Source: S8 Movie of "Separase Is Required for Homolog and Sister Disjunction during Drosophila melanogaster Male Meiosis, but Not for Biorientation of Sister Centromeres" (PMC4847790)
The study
The authors deplete subunits of the separase complex specifically in spermatocytes and use fixed preparations and live imaging to test what separase does in the two meiotic divisions. Separase is a protease that cleaves cohesin; THR (three rows) is one of its complex subunits in Drosophila.

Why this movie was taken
It follows the second meiotic division in spermatocytes depleted of THR by transgenic RNAi (thr-RNAi, bam-GAL4-VP16 driver), without a mutation in the homolog conjunction genes; companion movies show a control and THR depletion in an mnm mutant. Cid-EGFP (Cenp-A, green) marks centromeres; His2Av-mRFP (histone, shown in magenta) marks chromatin. Cysts released from dissected testes were filmed in culture medium on a spinning disc confocal. Single panel; stacks of 15 planes 1 µm apart, one per minute; the printed clock runs from 0 to 101 min. Scale bar 5 µm.

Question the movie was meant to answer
How do sister centromeres and chromatin behave during meiosis II when THR is depleted?

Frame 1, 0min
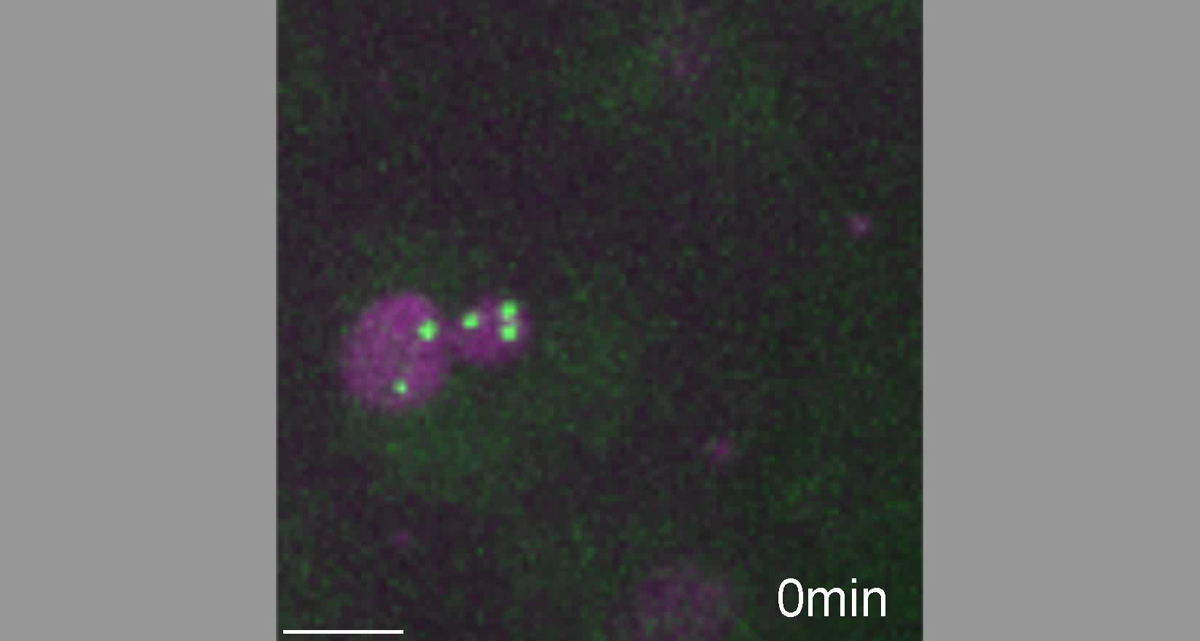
The system is a Drosophila male germ cell between its two meiotic divisions. Normally, meiosis I separates homologs, which fly males pair without crossovers using conjunction proteins such as MNM. Sister centromeres stay together, protected from separase by the shugoshin MEI-S332. In meiosis II, the spindle pulls sister kinetochores toward opposite poles, and separase, freed at anaphase, removes the remaining cohesion so that sisters part. Depleting THR should disable separase, so the movie tests whether sister centromeres and chromatin can still come apart. Because homolog conjunction is genetically intact here, any failure carried over from meiosis I will also shape what follows.

The cell appears to be in interkinesis or just before meiosis II. His2Av is spread smoothly through two rounded nuclear masses, with no condensed chromosomes. These masses are unequal, roughly 4.5 and 3 µm across, and meet at a narrow chromatin neck, which suggests that meiosis I pulled the chromosomes only partly apart. That history was not filmed, and two touching nuclei could look similar. Cid marks two spots in the larger mass and three in the smaller. With four chromosomes expected per normal secondary spermatocyte, several spots probably contain clustered centromeres, so each cannot yet be read as one sister pair.

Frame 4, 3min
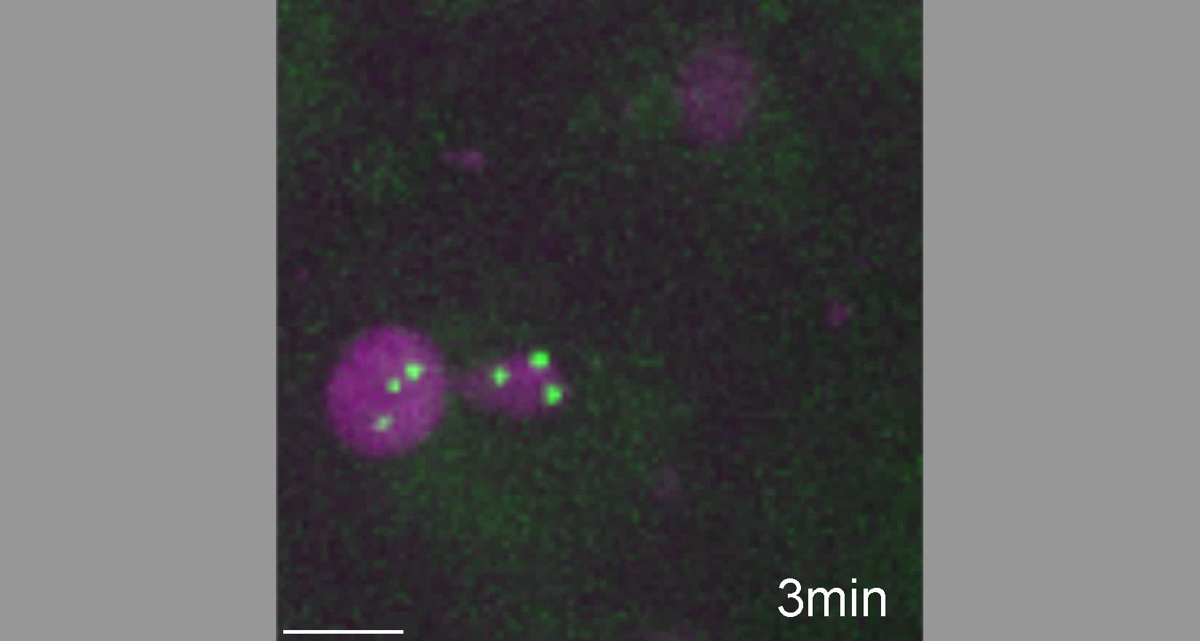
The cell is still in interkinesis: His2Av remains smooth in both masses, with no chromosome condensation. The two nuclei are moving apart but do not come free of each other. Their centres go from about 4 to 5.5 µm apart, and the smaller one is drawn into a teardrop whose faint His2Av tip points at the larger. This favours a real chromatin tether over two nuclei merely touching, probably left by unresolved chromosomes from meiosis I. The larger nucleus also swells slightly, to about 5 µm, as re-formed nuclei do when chromatin decondenses.

The two Cid spots at the far end of the smaller nucleus drift steadily from about 0.9 to 1.5 µm apart. In the larger nucleus, a third, dimmer spot appears beside the brighter one at 3 min. Centromeres loosening from clusters could explain both changes, though the new spot may simply have moved into view. With chromatin uncondensed, neither is evidence of sister separation.

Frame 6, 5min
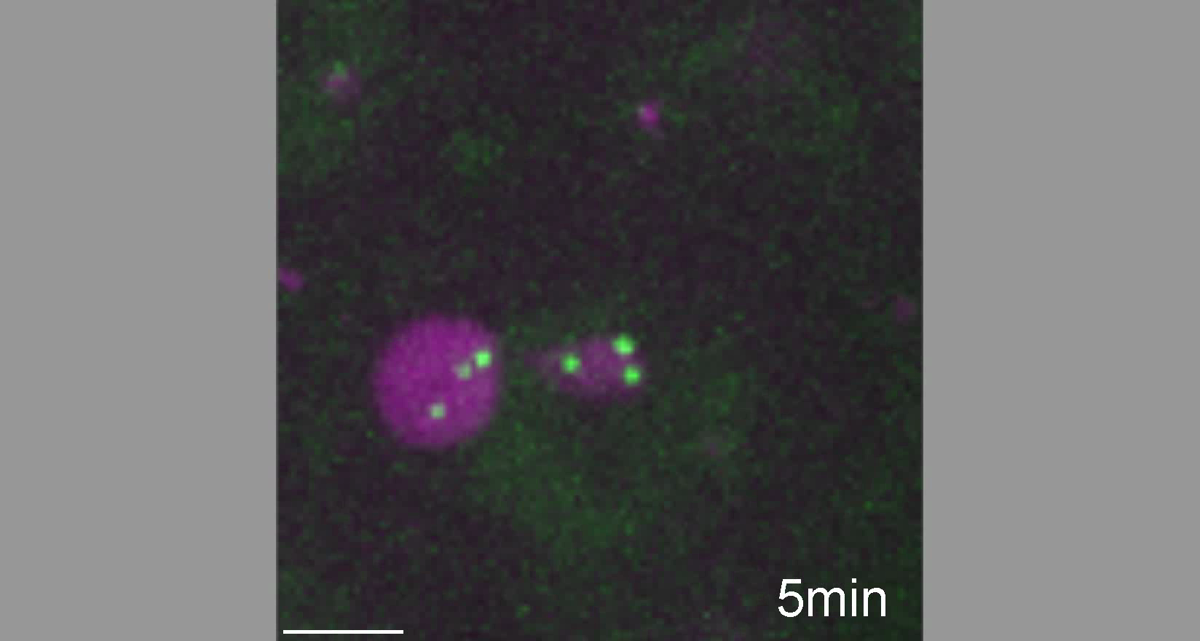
The two nuclei keep separating in interkinesis. Their centres go from about 5.4 to 6.7 µm apart, while His2Av stays smooth in both, so chromosome condensation for meiosis II has not begun. The chromatin link thins until a gap of roughly 1.5 µm shows no visible His2Av at 5 min. The tether may have snapped, or a strand too thin to detect may remain. The smaller nucleus keeps its tip pointed at its partner, so its chromatin either is still under pull or has not yet relaxed.

In the larger nucleus, the paired Cid spots shift together toward the side facing the smaller nucleus, about 1 µm apart throughout, and the third spot barely moves. Tension through a remaining strand could do this, but so could nuclear rotation.

The far pair of spots in the smaller nucleus is now about 1.3 µm apart, so the steady widening noted earlier has not continued and was probably centromere jostling. Each nucleus retains three spots, with no sign of sister centromeres separating.

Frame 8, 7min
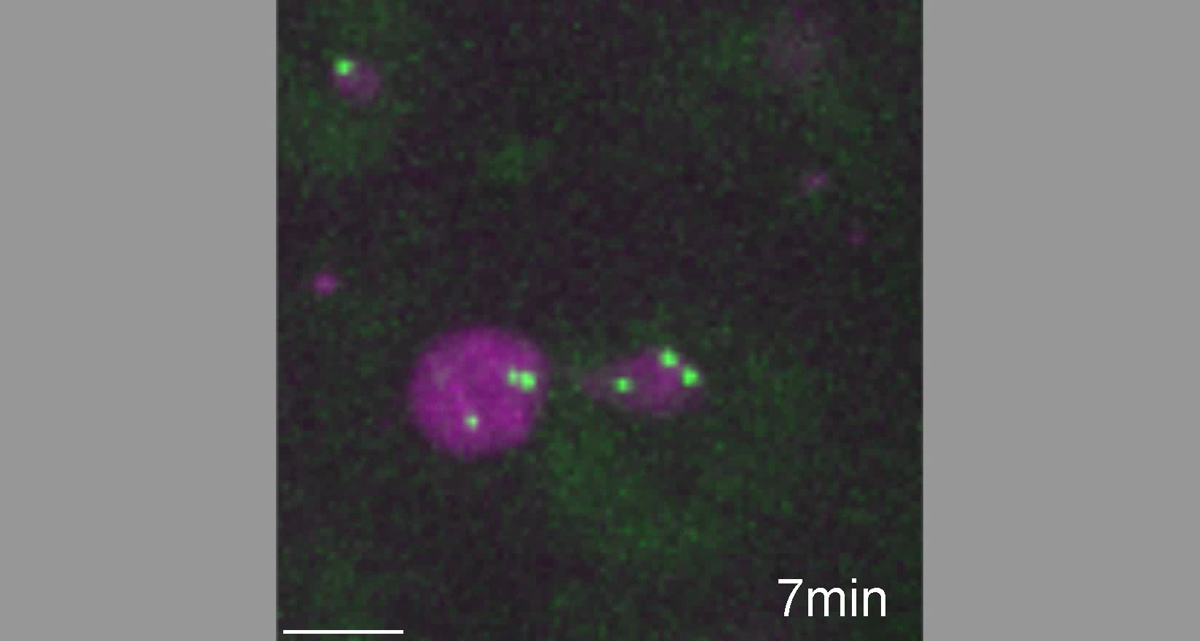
The two nuclei remain in interkinesis and are probably still joined by a thin chromatin strand. Their centres go only from about 6.7 to 7.2 µm apart, slower than before, and the smaller nucleus stays drawn to a point facing its partner. Very faint His2Av crosses the gap at 6 min and perhaps still at 7 min, which weakens the earlier idea that the tether had snapped. A snapped strand would probably have let the teardrop round up.

In the larger nucleus, the paired Cid spots close from about 1 to 0.6 µm and lie near the edge facing the tether, while the third stays back. That is centromeres regrouping in loose chromatin, or a pair turning in depth, and not separation. The three spots in the smaller nucleus keep their spacing.

His2Av in the larger nucleus looks slightly uneven at 7 min. This could be the first hint of condensation, but it is too weak to count as entry into meiosis II.

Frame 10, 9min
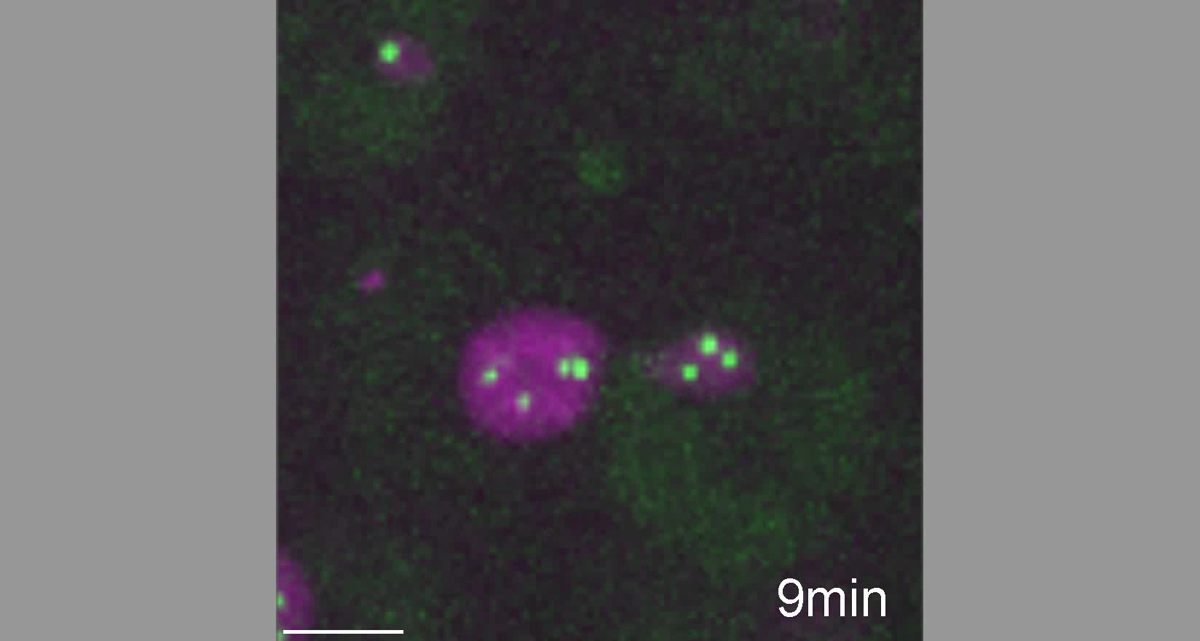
The two nuclei have stopped moving apart and remain in interkinesis, with their centres steady at about 7.3 µm. They shift together with their neighbours, so that movement is drift of the cyst. The smaller nucleus becomes shorter and rounder, its tip fades to faint flecks, and its nearest Cid spot moves back from the tip, closing from about 2.2 to 1.4 µm from the upper far spot. Together these suggest that the pull on its chromatin is easing, because the tether has either slackened or given way. Nuclear rotation could explain part of the shortening.

In the larger nucleus, a fourth Cid spot appears at 8 min on the side away from the partner and persists. It emerges far from the other spots, which argues against a sister pair splitting. It probably came into focus, so the earlier count of three was low. The seven spots now visible approach the eight expected if every sister pair formed one spot, though clustering could mask other arrangements. His2Av still shows no distinct chromosomes.

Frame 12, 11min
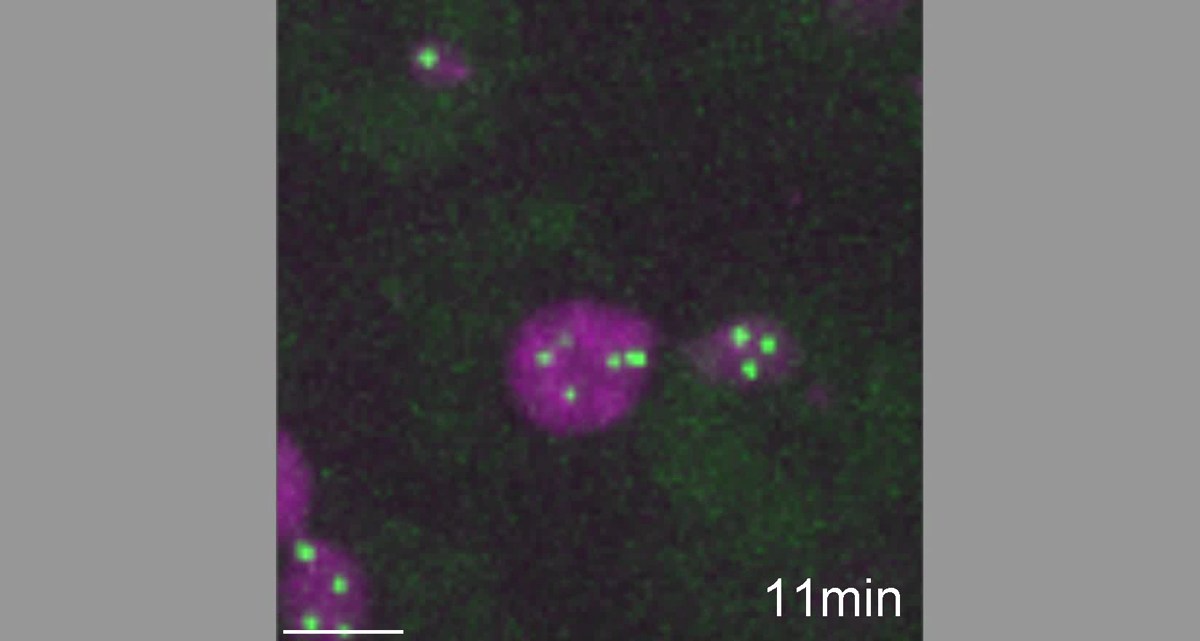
Both nuclei remain in interkinesis, with His2Av still diffuse and only slightly mottled. The smaller nucleus again shows a faint chromatin wedge pointing at its partner, and the distance between centres eases only slightly, from about 7.2 to 6.8 µm. This weakens my suggestion that the tether had given way: a slack strand, or chromatin slow to recoil, fits better. Its three centromeres turn together between 10 and 11 min: the one that had faced the partner swings to the side, and the former upper far one now lies nearest the wedge. The nucleus or its chromatin is therefore probably rotating, so which centromere lies nearest the wedge does not report pull on the tether.

In the larger nucleus, a faint fifth Cid spot resolves beside one on the side away from the partner, probably a centromere leaving a cluster or coming into focus. Five plus three gives the eight expected if each sister pair forms one spot. A 5:3 split would mean homologs were shared unequally in meiosis I, but clustering makes this tentative. The outermost spot also looks elongated at 11 min, which could be two centromeres or movement during the stack, so it is not yet evidence of sister separation.

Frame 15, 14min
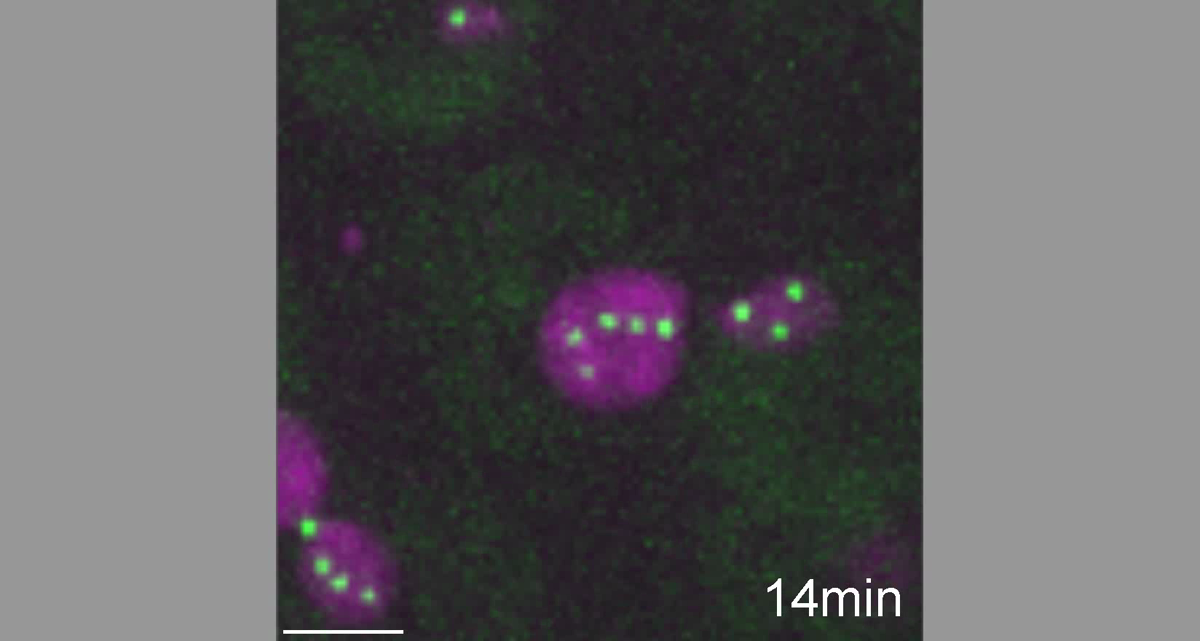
Both nuclei remain in interkinesis, about 7 µm apart, with His2Av mottled but not resolved into chromosomes. Their centromeres keep rearranging. In the larger nucleus, the faint fifth Cid spot brightens and stays distinct, moving to about 1.5 µm from its neighbour, which strengthens the count of five. The outermost spot is compact again from 12 min, so its elongation was probably movement or transient overlap and not sister splitting.

In the smaller nucleus, the centromere that rotation brought round to face the partner moves away from the far one, from about 1.3 to 2.4 µm, while the other two spacings grow less. His2Av is stronger around it at 14 min. Pull on this chromosome through a remaining strand could explain this, but tilt in depth could contribute. It is not the centromere that faced the partner before 10 min, so this is not the same chromosome being released and pulled again.

A neighbouring pair of nuclei touches with a Cid spot at the junction, and a tiny chromatin mass elsewhere carries one spot. Incomplete or unequal meiosis I segregation is therefore probably not confined to this cell.

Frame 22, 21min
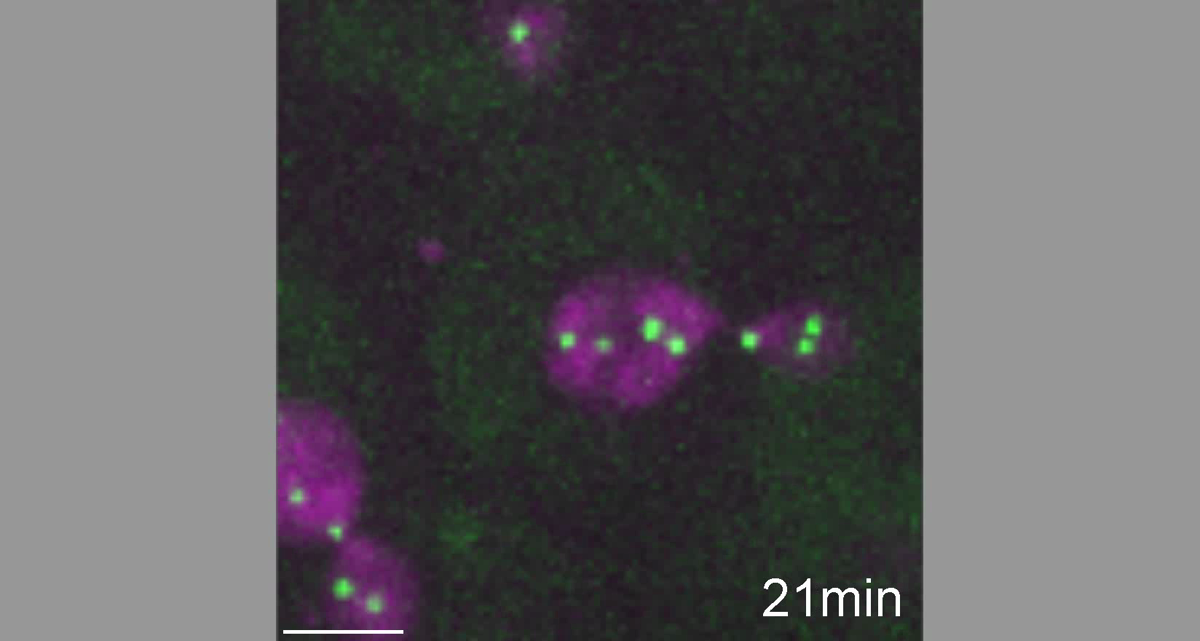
The cell is probably leaving interkinesis and starting to condense its chromosomes for meiosis II, with the chromatin link to its partner still in place. By 20 to 21 min His2Av in the larger nucleus has broken into brighter patches around darker gaps, the clearest sign of condensation so far, though no individual chromosomes can be resolved.

From about 16 to 18 min the larger nucleus also develops a point facing the smaller one, whose own tip carries a Cid spot. Two opposed points, with centres still about 7 µm apart, support a persistent strand under tension, despite the gap in visible His2Av. Chromatin compaction could be pulling it taut, but that is a guess.

Two of the five Cid spots in the larger nucleus close together and merge into one bigger spot by 21 min, leaving four. This is clustering or overlap in projection, the opposite of sister separation. The smaller nucleus keeps three, its far pair closing from about 1.8 to 1 µm. The neighbouring pair also remains in contact.

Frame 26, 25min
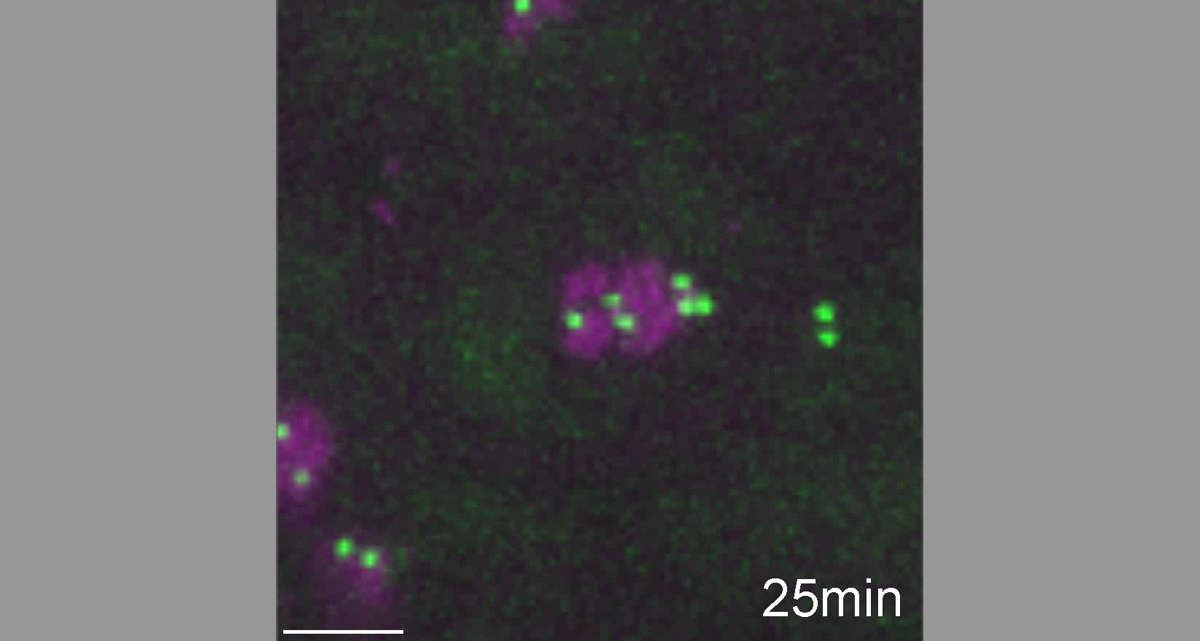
The cell is entering meiosis II, and condensation is gathering chromatin that meiosis I left strung between the two nuclei. The larger mass shrinks from about 7 to 5.5 µm long, and its His2Av resolves into two main clumps. Diffuse His2Av fades in both nuclei between 21 and 23 min, consistent with envelope breakdown releasing unbound histone.

The smaller nucleus's inner centromere then crosses about 2 µm toward the larger mass, trailing a little chromatin, and reaches its edge by 25 min. This strongly supports the persistent tether: the chromosome probably recoiled or was reeled in by compaction, though spindle forces could help. The two far centromeres do not follow. They are left about 5 µm behind it and end up roughly 1 µm further from the middle of the main mass, with almost no visible His2Av. They could be tiny fourth chromosomes, or centromeres on overstretched chromatin.

The merged Cid spot reopens at 24 min, confirming overlap. Six plus two spots still make eight, so no sister separation is evident. Neighbouring nuclei compact too, suggesting synchronous entry.

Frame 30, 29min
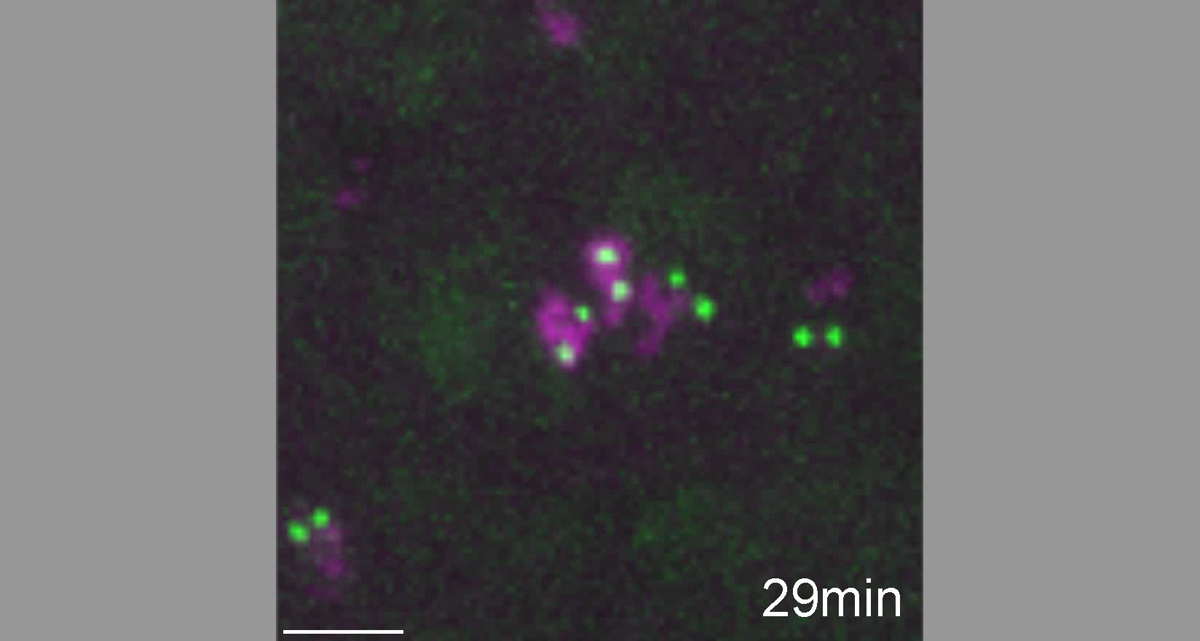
The cell has moved into prometaphase II, and spindle forces are probably starting to act on its kinetochores. His2Av clears into gaps from 27 to 28 min, then by 29 min separates into two bright clumps and a fainter one. In that last minute the row of four central Cid spots rearranges, one shifting about 2 µm, leaving two spots on each bright clump. Such an abrupt change fits microtubule pulling better than condensation alone.

The two centromeres next to the fainter chromatin lie beyond its edge, as if leading trailing arms. The distant pair turns roughly 90° and widens from about 1.1 to 1.4 µm. Faint His2Av appears some 2 µm from that pair, so it may not be as bare as I suggested.

Eight spots remain throughout, now in four pairs 1.3–1.8 µm apart. These could be homologs still conjoined, each spot an unsplit sister pair, or sister centromeres of four chromosomes already apart. Since no spot visibly splits, I favour the former tentatively.

